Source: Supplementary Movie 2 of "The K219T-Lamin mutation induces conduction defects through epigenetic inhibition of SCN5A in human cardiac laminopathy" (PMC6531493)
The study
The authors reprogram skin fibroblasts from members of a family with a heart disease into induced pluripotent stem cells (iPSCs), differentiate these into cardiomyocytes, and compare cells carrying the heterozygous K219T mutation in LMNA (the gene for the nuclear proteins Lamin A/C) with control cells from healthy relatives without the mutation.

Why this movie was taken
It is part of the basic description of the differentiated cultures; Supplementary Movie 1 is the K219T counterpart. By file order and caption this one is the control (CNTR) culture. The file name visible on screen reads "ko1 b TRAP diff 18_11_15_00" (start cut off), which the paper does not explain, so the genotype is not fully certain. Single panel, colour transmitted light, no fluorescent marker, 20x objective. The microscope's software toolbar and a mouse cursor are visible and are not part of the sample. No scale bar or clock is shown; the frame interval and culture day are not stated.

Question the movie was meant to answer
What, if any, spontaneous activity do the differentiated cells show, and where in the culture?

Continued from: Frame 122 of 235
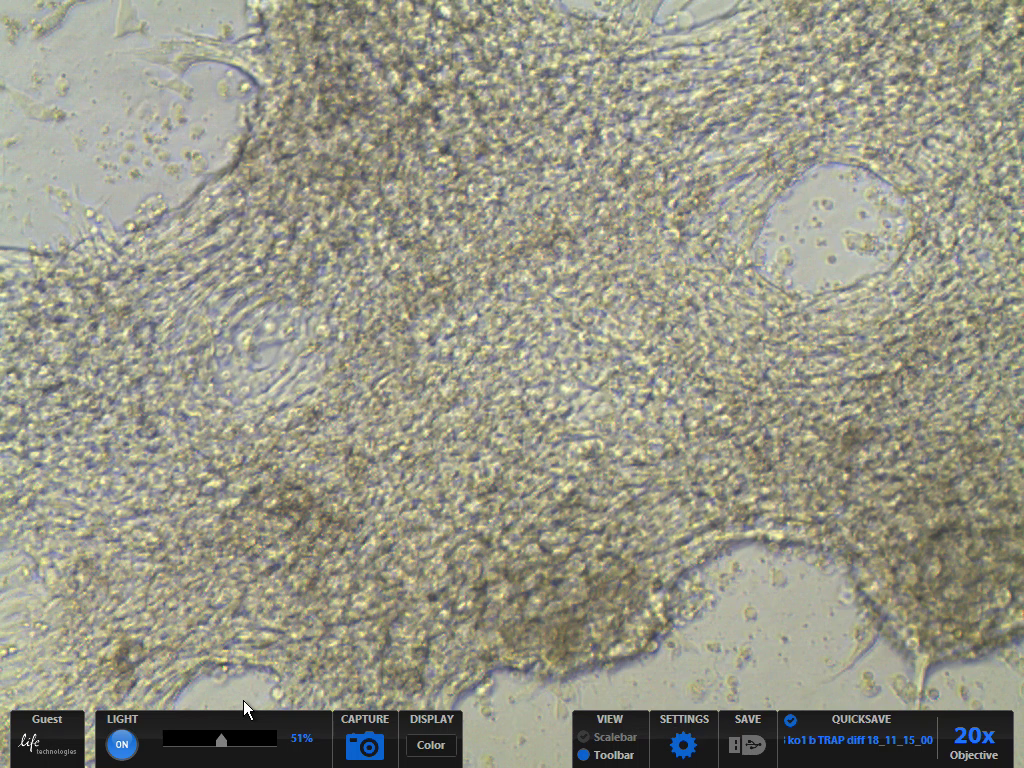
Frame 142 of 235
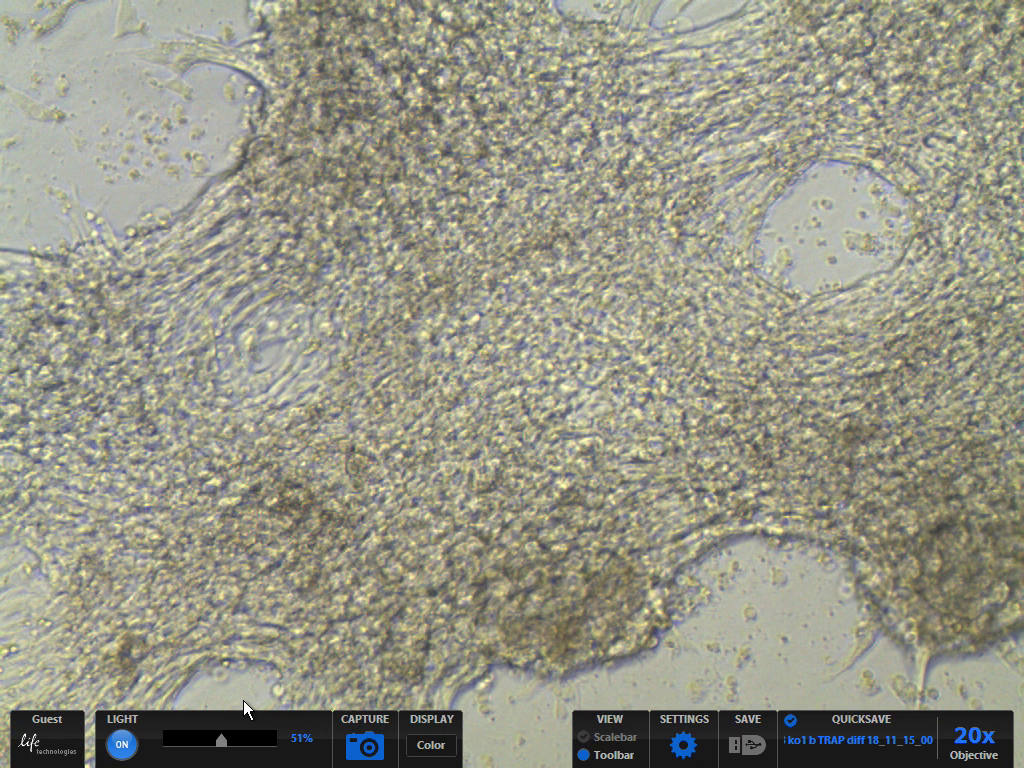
The tissue rests for most of this interval and then contracts again. Only slow settling is seen to about frame 135. At frames 137 to 140 the outer flank shortens and draws the thin patch and the nearby margin outward. By frame 142 the main pull has taken over: the dense tissue and its strand move inward from the upper-left gap, the lower gap's rim and the mound beside it rise into the sheet, and the near rim of the round opening is pulled the opposite way to the margin. Loose bodies stay put.

Opposite shifts at the two sides show that the sheet between them shortens, and the centre does contract in area. Separate regions start within a few frames of one another, which fits an action potential spreading through coupled cells, while the fixed lead of the flank argues against perfect synchrony. Onsets near frames 15, 55, 95 and 137 are 40 to 42 frames apart, so the pacing is regular.

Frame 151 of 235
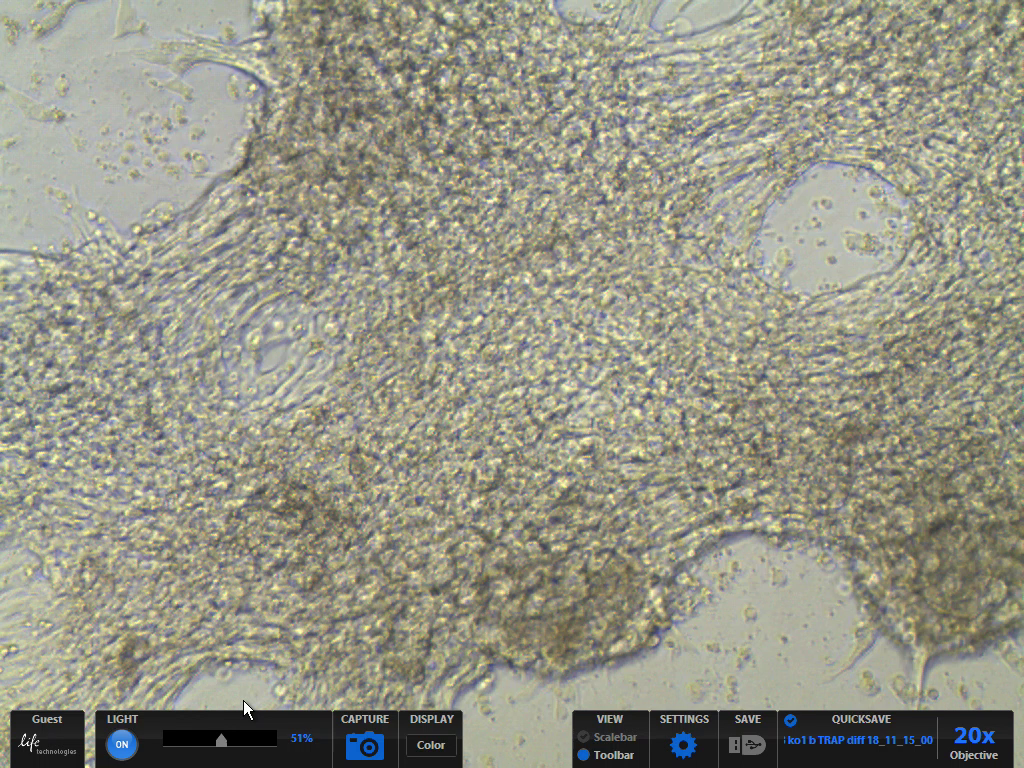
The fourth contraction builds to its peak. From frame 142 to frame 151 the dense margin at the upper-left gap travels about twice as far inward, the near rim of the round opening moves farther toward the centre, and the lower gap's rim rises farther into the sheet. The centre shortens most, losing about 5 to 6% of its area. The mound beside the lower gap has already begun to ease back by frame 151, and the outer flank has lost its early shortening. Loose bodies stay put.

The thin patch opens while this tension rises, from about frame 144, its flat cells and the clear space among them becoming more distinct. That timing fits compliant, probably non-muscle cells being stretched by the muscle around them, though cells moving into focus may exaggerate it. Regions that began earlier also tend to let go earlier, as expected if each cell's calcium transient lasts a similar time and excitation arrives in sequence; differences in load could give the same order.

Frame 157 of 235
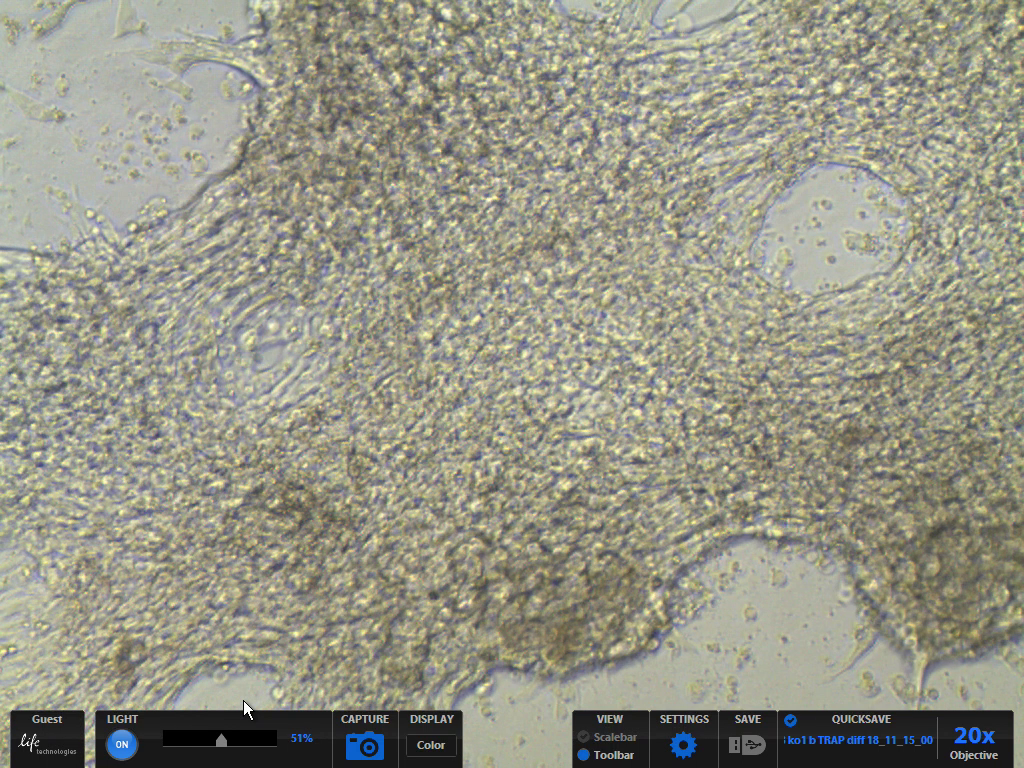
The fourth contraction holds near its peak to about frame 154 and then relaxes. Recoil is visible at frame 155, and by frame 157 about half of the displacement has gone. The dense margin and its strand move outward toward the upper-left gap, the mound beside the lower gap has mostly returned, and the rim of the round opening and the lower gap's rim are on their way back. The loose bodies stay put.

The whole sheet takes part, so this is release by the muscle and not a second pull near the gap. Calcium reuptake and myosin detachment would let the stretched aligned cells and the attachments draw the margin back. The fall occupies fewer frames than the rise, partly because the rise includes staggered starts across the sheet. The centre lets go after the mound, in line with earlier beats, and the patch narrows slightly as the pull on it ends.

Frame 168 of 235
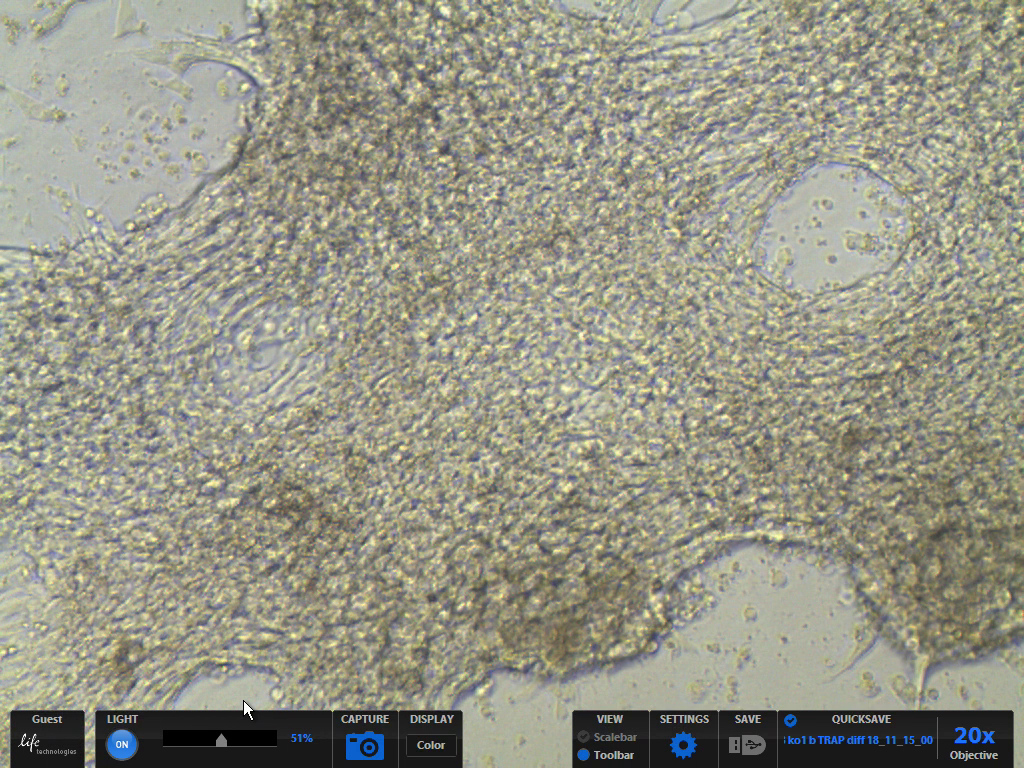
The sheet finishes relaxing and enters its resting phase. The recoil under way at frame 157 continues to about frame 162, and by frame 168 the margin, strand, round opening, lower gap's rim and mounds are all back within a small fraction of their movement from the earlier resting positions. The flat cells of the thin patch have returned with them.

Such a complete return shows that the tissue deforms elastically and does not creep from beat to beat, so the attachments and the cell layer are withstanding the strain. Myosin is probably detached and cytosolic calcium low, while the pacing cells depolarise slowly toward threshold; none of this is visible directly. The small difference left after each recoil fades over the first frames of rest. With earlier onsets 40 to 42 frames apart, the next should come near frames 177 to 179.

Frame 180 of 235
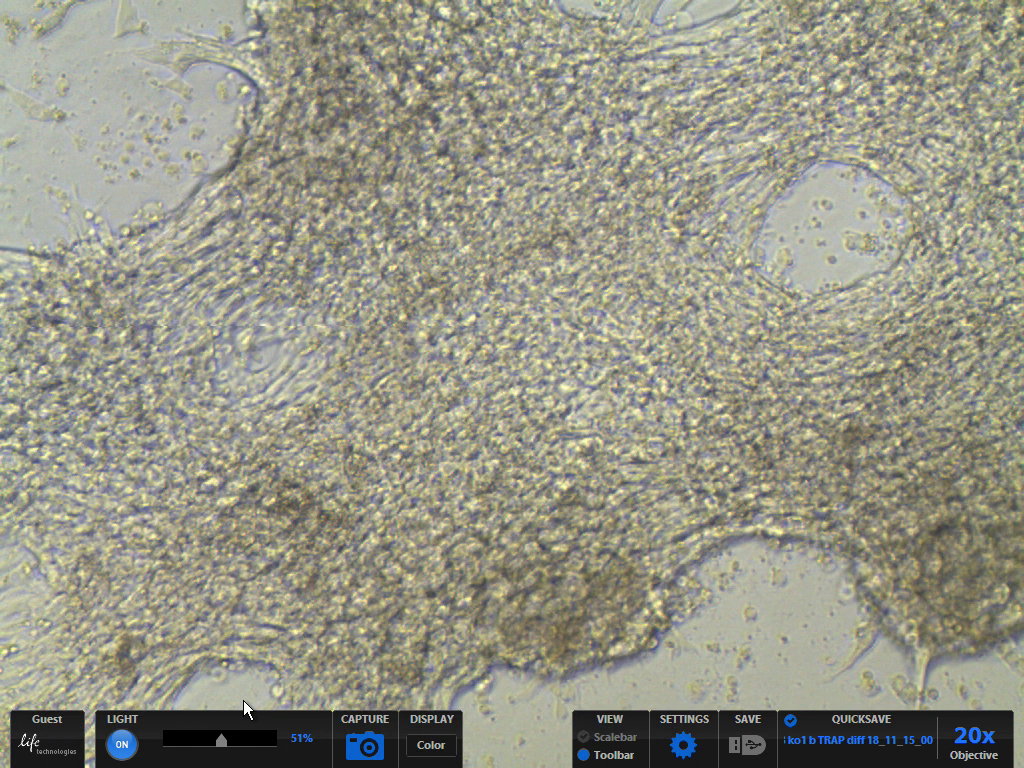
The tissue rests to about frame 177 and then begins its fifth contraction, on schedule. At frame 178 the outer flank has shortened and drawn the thin patch and the nearby margin toward it, while the centre has hardly deformed. Smaller shortening also shows in the dense tissue beside the upper-left gap and at the mound by the lower gap, so excitation has probably already reached several places. By frame 180 the lower gap's rim and its mound have risen clearly into the sheet, and the outward drag on the patch is easing. The margin still shows its frame 178 position, but this frame joins two moments, with the upper tissue older than the lower, so it cannot show which of those regions moved first.

The onset comes 41 frames after the last, and the flank again leads. Spread through gap junctions would engage the sheet in a repeatable order like this, though mechanical pulling between regions contributes and the electrical origin remains hidden.

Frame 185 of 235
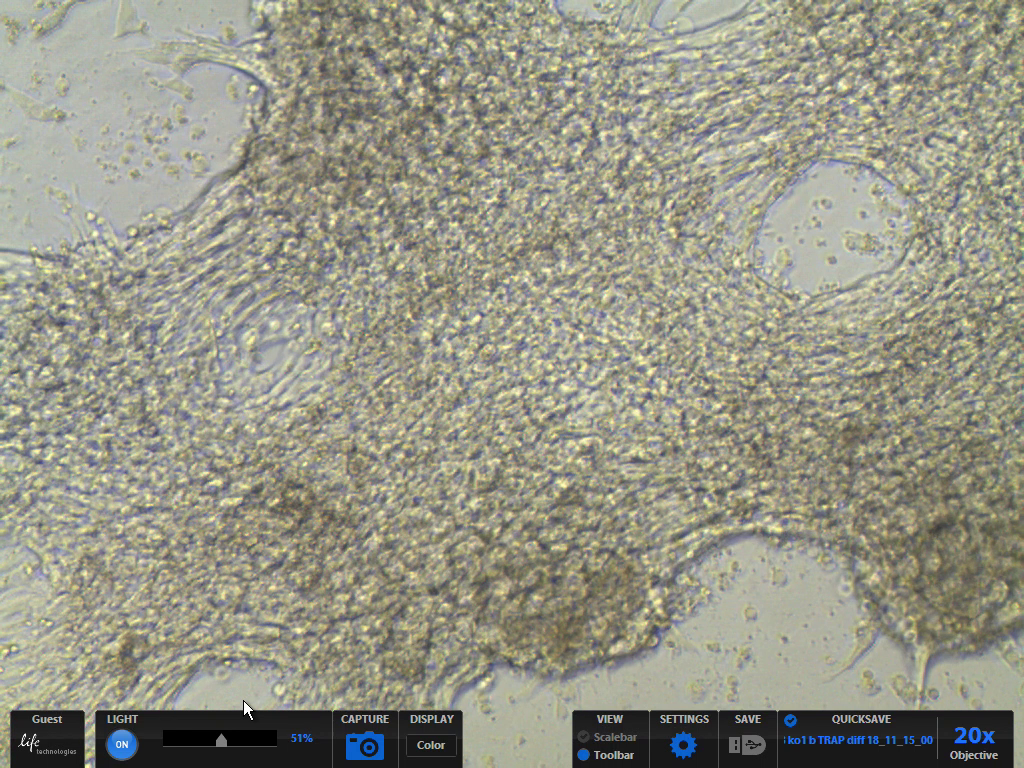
The contraction now spreads and strengthens through the whole sheet, reaching about three quarters of its usual peak by frame 185. The dense margin and its strand reverse from their first outward drag and are pulled well inward from the upper-left gap. The lower gap's rim and the mound beside it continue to rise into the sheet, and the near rim of the round opening shifts toward the centre. The outer flank gives up much of its early shortening. Loose bodies stay put.

The reversal shows one region overpowering another: the flank pulls first, then the larger mass of muscle in the centre draws the flank and margin back across. The aligned cells between margin and patch lengthen and the patch's flat cells become more distinct while the pull is growing, which supports passive stretching, with focus possibly adding to the effect. The upper margin and the lower mound gain tension through the same frames, so there is no clear delay between those two sites.

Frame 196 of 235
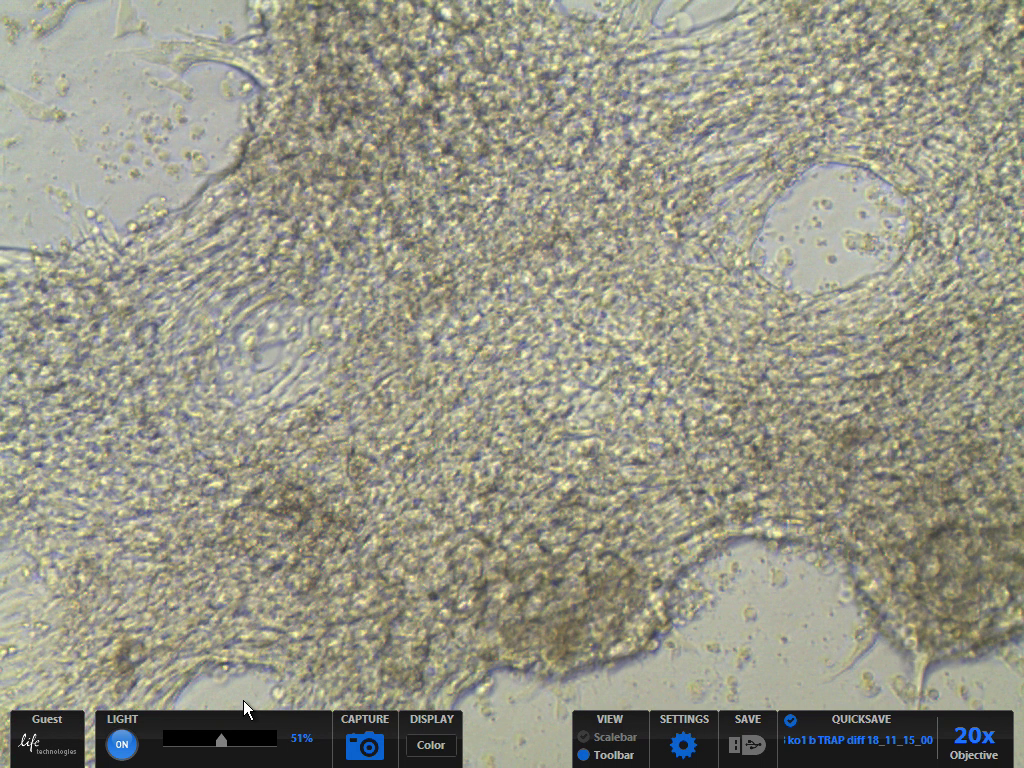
The fifth contraction peaks near frame 191 and then relaxes. The dense margin is drawn farther inward after frame 185, and the centre shortens to its maximum. By frame 194 the recoil is already clear, and by frame 196 only about two fifths of the peak displacement remains. The margin has moved back toward the upper-left gap, the mound beside the lower gap has nearly returned, and the lower gap's rim and the edge of the round opening are halfway back or further. Loose bodies stay put.

The recoil involves every region and proceeds over several frames, so it looks like muscle release followed by elastic return, and needs no slipping of attachments. Calcium reuptake and detachment of myosin are the likely cause. The timing from onset to half release, about 18 frames, matches the earlier beats. The patch stays distinct while the sheet recoils, so its appearance follows focus and local stretch more than the phase of the cycle.

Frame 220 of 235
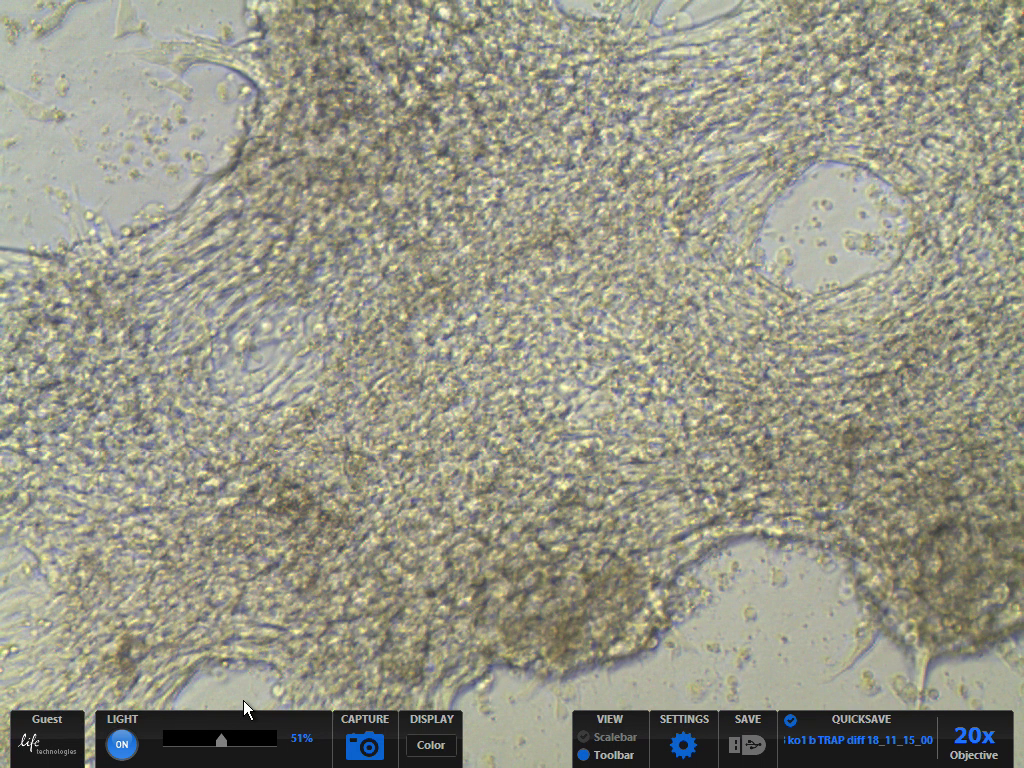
The sheet completes its relaxation, rests, and begins a sixth contraction. Recoil ends by about frame 203, and the tissue is still to frame 214. From frame 216 the outer flank shortens first and draws the thin patch and the nearby margin toward it. By frame 220 the lower gap's rim and the mound beside it have been pulled up into the sheet. The upper tissue in this frame still shows its frame 218 position, because the picture joins two moments, so its apparent delay has no biological meaning. Loose bodies stay put.

This onset comes about 38 frames after the one at frame 178, slightly early but close to the earlier spacing, as expected of spontaneous pacing with modest beat-to-beat variation. The crowding of the patch is the outward drag of the flank, seen at the start of each beat: compliant cells are pulled lengthwise and squeezed across before the main contraction arrives. Excitation probably spreads through coupled cells, though the movement cannot trace it.

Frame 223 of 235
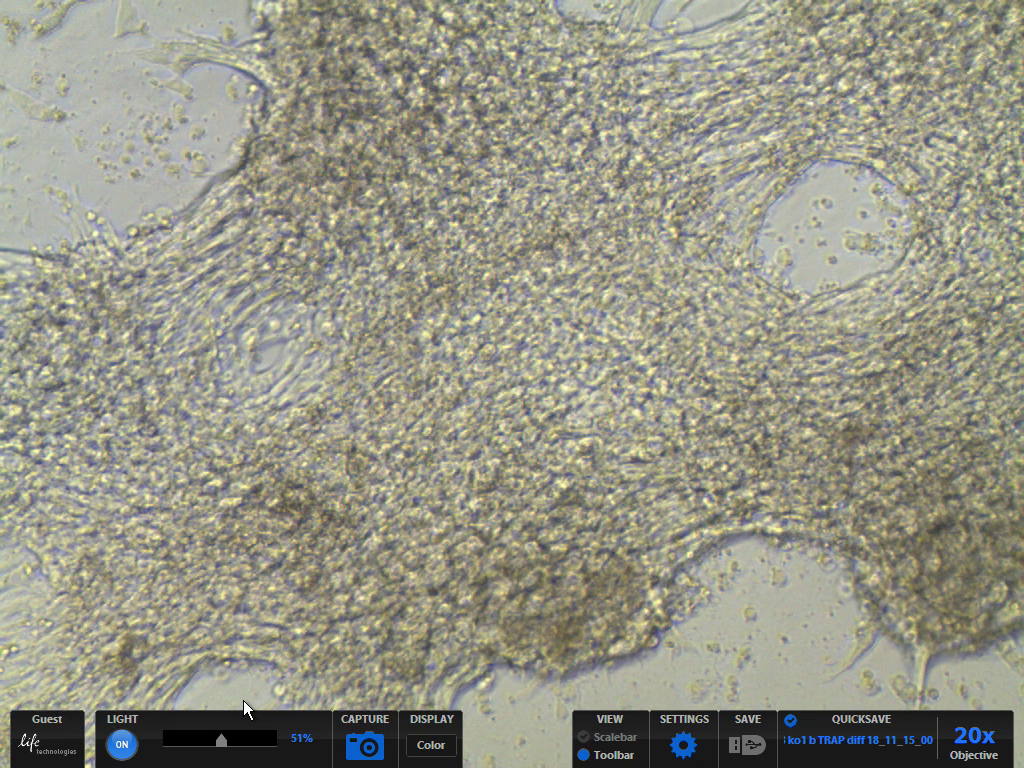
The main contraction takes over from the early pull of the outer flank. Between frames 220 and 223 the dense margin and strand at the upper-left gap reverse and move well inward, the near rim of the round opening is drawn toward the centre, and the lower gap's rim and mound rise farther into the sheet. Displacement reaches about seven tenths of its usual peak. Loose bodies stay put.

The centre of the sheet shortens strongly here, so its muscle probably now outweighs the flank and pulls it back across. The thin patch changes with it: its squeezing across eases, its flat cells become distinct, and the curved cells along its upper rim separate, while the aligned cells between it and the margin lengthen. This is the same sequence as at frames 180 to 185 and is best read as passive cells being dragged one way and then stretched another, with focus perhaps sharpening them. Calcium should be high and myosin engaged throughout these frames.

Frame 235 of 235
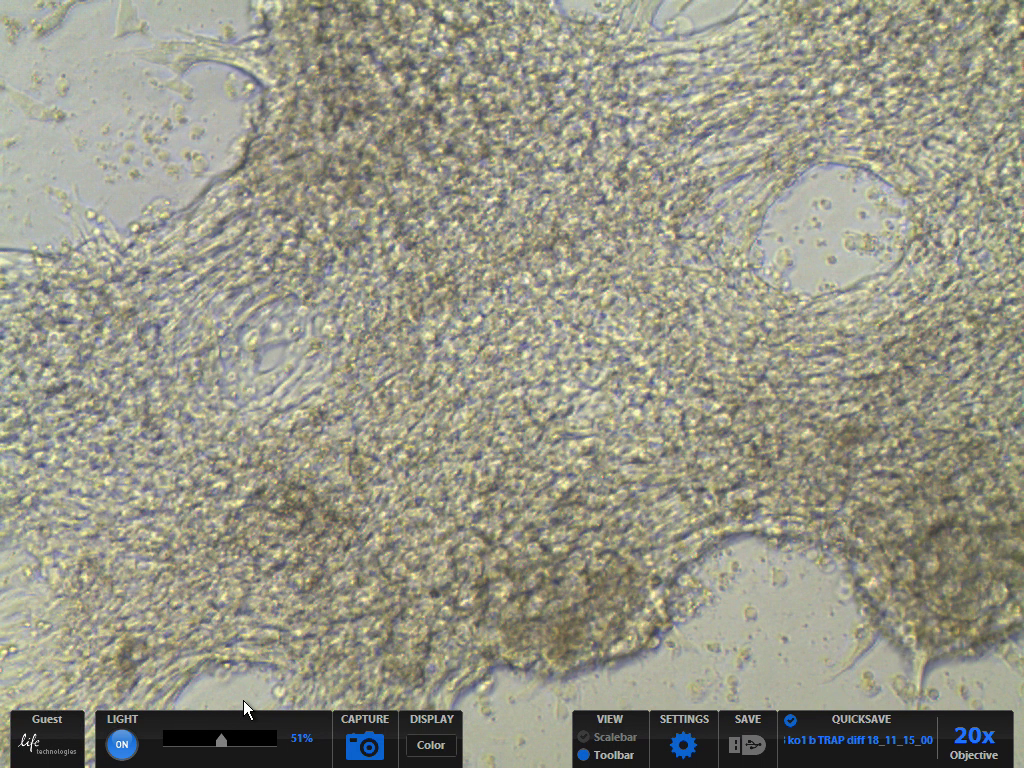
The sixth contraction reaches its peak, and the movie ends just as it begins to relax. After frame 223 the dense margin continues inward, displacement is greatest at about frames 229 to 233, and the first clear recoil appears only at frames 234 and 235. More than three quarters of the peak displacement still remains. The mound beside the lower gap has already eased well back, whereas the centre and the lower gap's rim are still strongly shortened or displaced, the order seen in earlier beats. Loose bodies stay put.

The last frame therefore shows contracted tissue with calcium probably starting to fall, and the margin lies inward of rest for that reason. Onsets near frames 15, 55, 95, 137, 178 and 216, spaced 38 to 42 frames apart, make regular spontaneous beating the clear best explanation. The outer flank leads each time and the whole sheet follows, consistent with coupled cardiomyocytes stretching passive cells, though the electrical pacing site is not visible. With no clock or certain genotype, neither a beat rate nor a lamin effect can be read here.

